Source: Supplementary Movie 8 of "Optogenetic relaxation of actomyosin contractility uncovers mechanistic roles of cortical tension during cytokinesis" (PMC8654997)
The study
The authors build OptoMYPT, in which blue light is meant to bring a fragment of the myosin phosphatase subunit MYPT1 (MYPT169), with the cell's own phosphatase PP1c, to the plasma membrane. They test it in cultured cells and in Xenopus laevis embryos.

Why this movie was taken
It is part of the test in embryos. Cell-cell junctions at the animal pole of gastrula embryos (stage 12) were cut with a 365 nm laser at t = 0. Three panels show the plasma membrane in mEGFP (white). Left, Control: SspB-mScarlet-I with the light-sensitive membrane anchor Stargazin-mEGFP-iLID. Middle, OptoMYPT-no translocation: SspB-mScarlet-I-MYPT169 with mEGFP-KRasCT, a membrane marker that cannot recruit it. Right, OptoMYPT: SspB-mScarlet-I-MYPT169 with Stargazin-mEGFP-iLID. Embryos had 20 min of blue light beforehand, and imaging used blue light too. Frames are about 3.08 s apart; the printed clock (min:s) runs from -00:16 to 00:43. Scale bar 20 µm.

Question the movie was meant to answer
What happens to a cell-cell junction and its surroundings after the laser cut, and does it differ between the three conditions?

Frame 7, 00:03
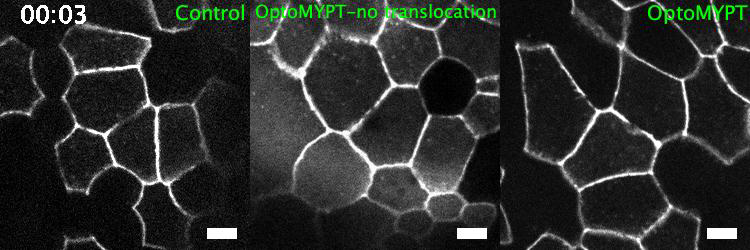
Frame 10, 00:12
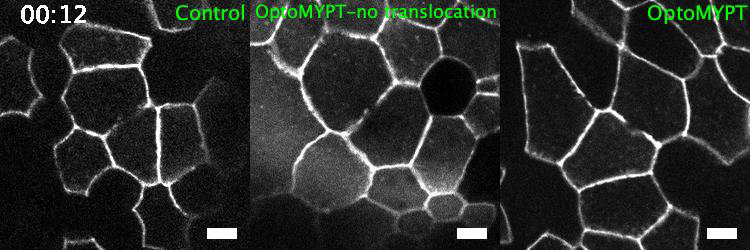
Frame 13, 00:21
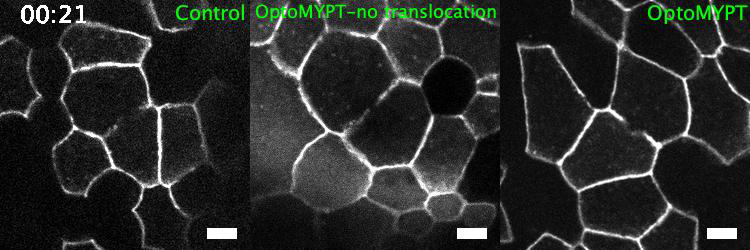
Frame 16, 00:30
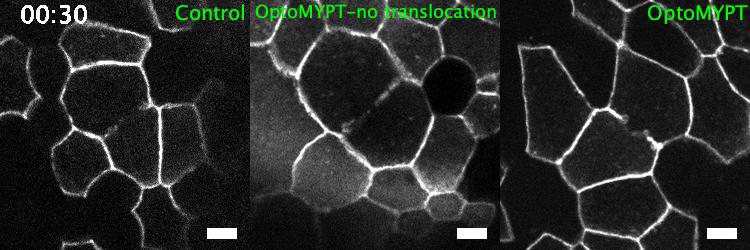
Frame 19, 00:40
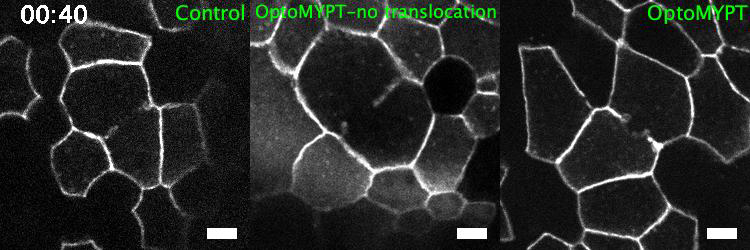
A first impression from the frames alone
Far borders sharpen while borders near the cut ends turn frayed, suggesting a fast change in lateral-membrane tilt. Seen: before the cut, the far side of the upper flanking cell is bounded by broad, frayed bands. From about 00:03 to 00:12 these collapse into much thinner, sharper lines. From about 00:15 the borders beside the faster end vertex, and the lower flanking cell's border beside the slower vertex, change the opposite way and become broad and granular. Because the two changes are opposite in one field, a uniform focus shift is unlikely. Inference: apical edges are carried outward while the lateral walls below lag, so sloping walls become upright and upright walls begin to slope. If so, the cut tips cell walls a whole cell diameter away within seconds, and recoil measured in one plane misses part of the deformation. The notes treated the fraying only as a static optical feature.

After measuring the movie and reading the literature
Distant cell borders sharpen after a cut
In one of three filmed cuts of a cell border in frog embryos, two of the three blurred borders on the far side of the neighbouring cells narrowed within seconds while borders beside the cut ends blurred, but a single imaging plane cannot say whether the cell walls tilted or the tissue moved in depth.

No z-stack was available, so the test that would decide between tilting walls and movement in depth could not be run. What can be established is the optical change, clear in one of three cuts.

In the no-translocation embryo, the far upper-left border of the upper flanking cell is a frayed band 5.35±0.15 µm wide before the cut. It is 4.55 µm in the first displaced frame and 2.78 µm at 12 s. Borders beside the two end vertices widen, for example 2.32 to 3.82 and 2.71 to 3.97 µm. At 12 s, 3 of 13 borders have narrowed and 5 have widened by over 0.3 µm. The far top border loses its haze by edge tracking but does not pass the width threshold. The changes start at t=0 to 3 s, not at 15 s. In the OptoMYPT panel 8 of 11 borders narrow and none is wider at the end; Control shows 1 of 9 narrower and 3 wider. The opposed pattern is therefore one event, with no claim about condition.

The reader inferred that walls tip as apical edges move outward, arguing that opposite changes exclude focus. On a curved embryo they do not, because moving the sheet in depth blurs one zone and sharpens another. Signs of such movement are an embryo limb that brightens to 1.35 of baseline and returns to 1.15 after reference correction, dimming of an uncut cell, and slow sharpening of OptoMYPT borders that touch neither flanking cell.

My own tests also count against a simple movement of the sheet. Distance from the cut correlates with width change (rho -0.73) but predicts nothing in held-out borders (R2 0.00), and a planar tip does worse. Three of six borders off the flanking cells hardly change. The upper-left border recovers by 8% while the limb loses about half its rise; the lower far border, in contrast, recovers by 86%. Hazes are one-sided. Edge movement of 5 versus 1 µm in one band suits a slope change but also follows from narrowing plus translation, and which edge is apical is unknown.

I put out-of-plane movement at 45% and true slope change as the main cause at 35%. They may coexist.

The paper's Fig. 3h-j and Fig. S6d,e measure only in-plane recoil. The nearest work opened, PMC6424563, reports stubs splaying perpendicular to the cut in the same tissue, not changes in distant borders. What remains is a caution about single-plane recoil, and a reason to repeat cuts with fast z-stacks.

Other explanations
A. True change of lateral-wall slope as the main cause (reader's reading): about 35%. FOR: changes concentrate on the flanking pair and vertex borders; the edges of one band separate (upper-left: inner +5.0, outer +1.0 µm by 12-15 s); one-sided hazes; persistence of the upper-left change (8% recovered). AGAINST: narrowing plus outward translation gives the same edge pattern by arithmetic; which edge is apical is unknown, so 'apical leads, basal lags' is untested; the lower far border reverts; no opposed pattern in 2 of 3 cuts. The reader's argument that opposite changes exclude a focus shift does not hold for a curved sheet.
B. Embryo or stage movement not caused by tension release: about 12%. FOR: OptoMYPT sharpening starts late and spreads over f7-f16; slight pre-cut brightness drift. AGAINST: in the no-translocation panel widths are flat for five frames and change in f6.
C. Wrinkling or compression of neighbours at the retreating vertex: about 7%, for the outer-side haze of the right border only; no test available.
D. Noise, saturation, bleaching or overlay as the whole effect: <1%. The upper-left change is far beyond pre-cut scatter and its peak rises 110 to 167. Interior dimming of the flanking cells (about 44-46 to 16-19) may include probe leaking through the wound, so it is not proof of depth change; it is absent in the two Stargazin panels.

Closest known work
Nearest, opened by passages: PMC6424563, junction ablation in gastrula Xenopus. Same: tissue, stage, cut, deformation beyond recoil along the junction (perpendicular separation and splaying of cut stubs). Differs: no width or slope change of distant borders in the passages read. 
PMC10918254, opened by passages: wounding of Xenopus embryos, actin and calcium waves; no such change in the passages read. 
PMC10366990, opened by passages: Drosophila recoil protocol that takes a z-stack before and after a cut; no tilt result. 
PMC12516192, PMC7214536, PMC8476025: titles/openings only, not tests. 
Left as new: only the opposed width changes of uncut borders in one cut. Eight title/abstract searches are a limited search.

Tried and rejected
Uniform defocus of a flat sheet: rejected by the sharpness map and opposed widths in the no-translocation panel. Radial distance and planar tip as predictors: fail leave-one-out (0.00 and -0.36); starting width does slightly better (0.27); partial rho for distance given starting width -0.64. Edge tracking as a tilt test: not decisive. Time-course comparison (limb vs assumed recoil curve): not decisive, both correlate with most borders. Interior darkening as a depth gauge: confounded by possible leakage. Movie 7: uncut walls appear as slanted bands at 00:19, so slope is ordinary, but it cannot test second-scale change. My earlier verdict 'artefact' and 60% were withdrawn, because the added tests did not support one simple movement of the sheet.

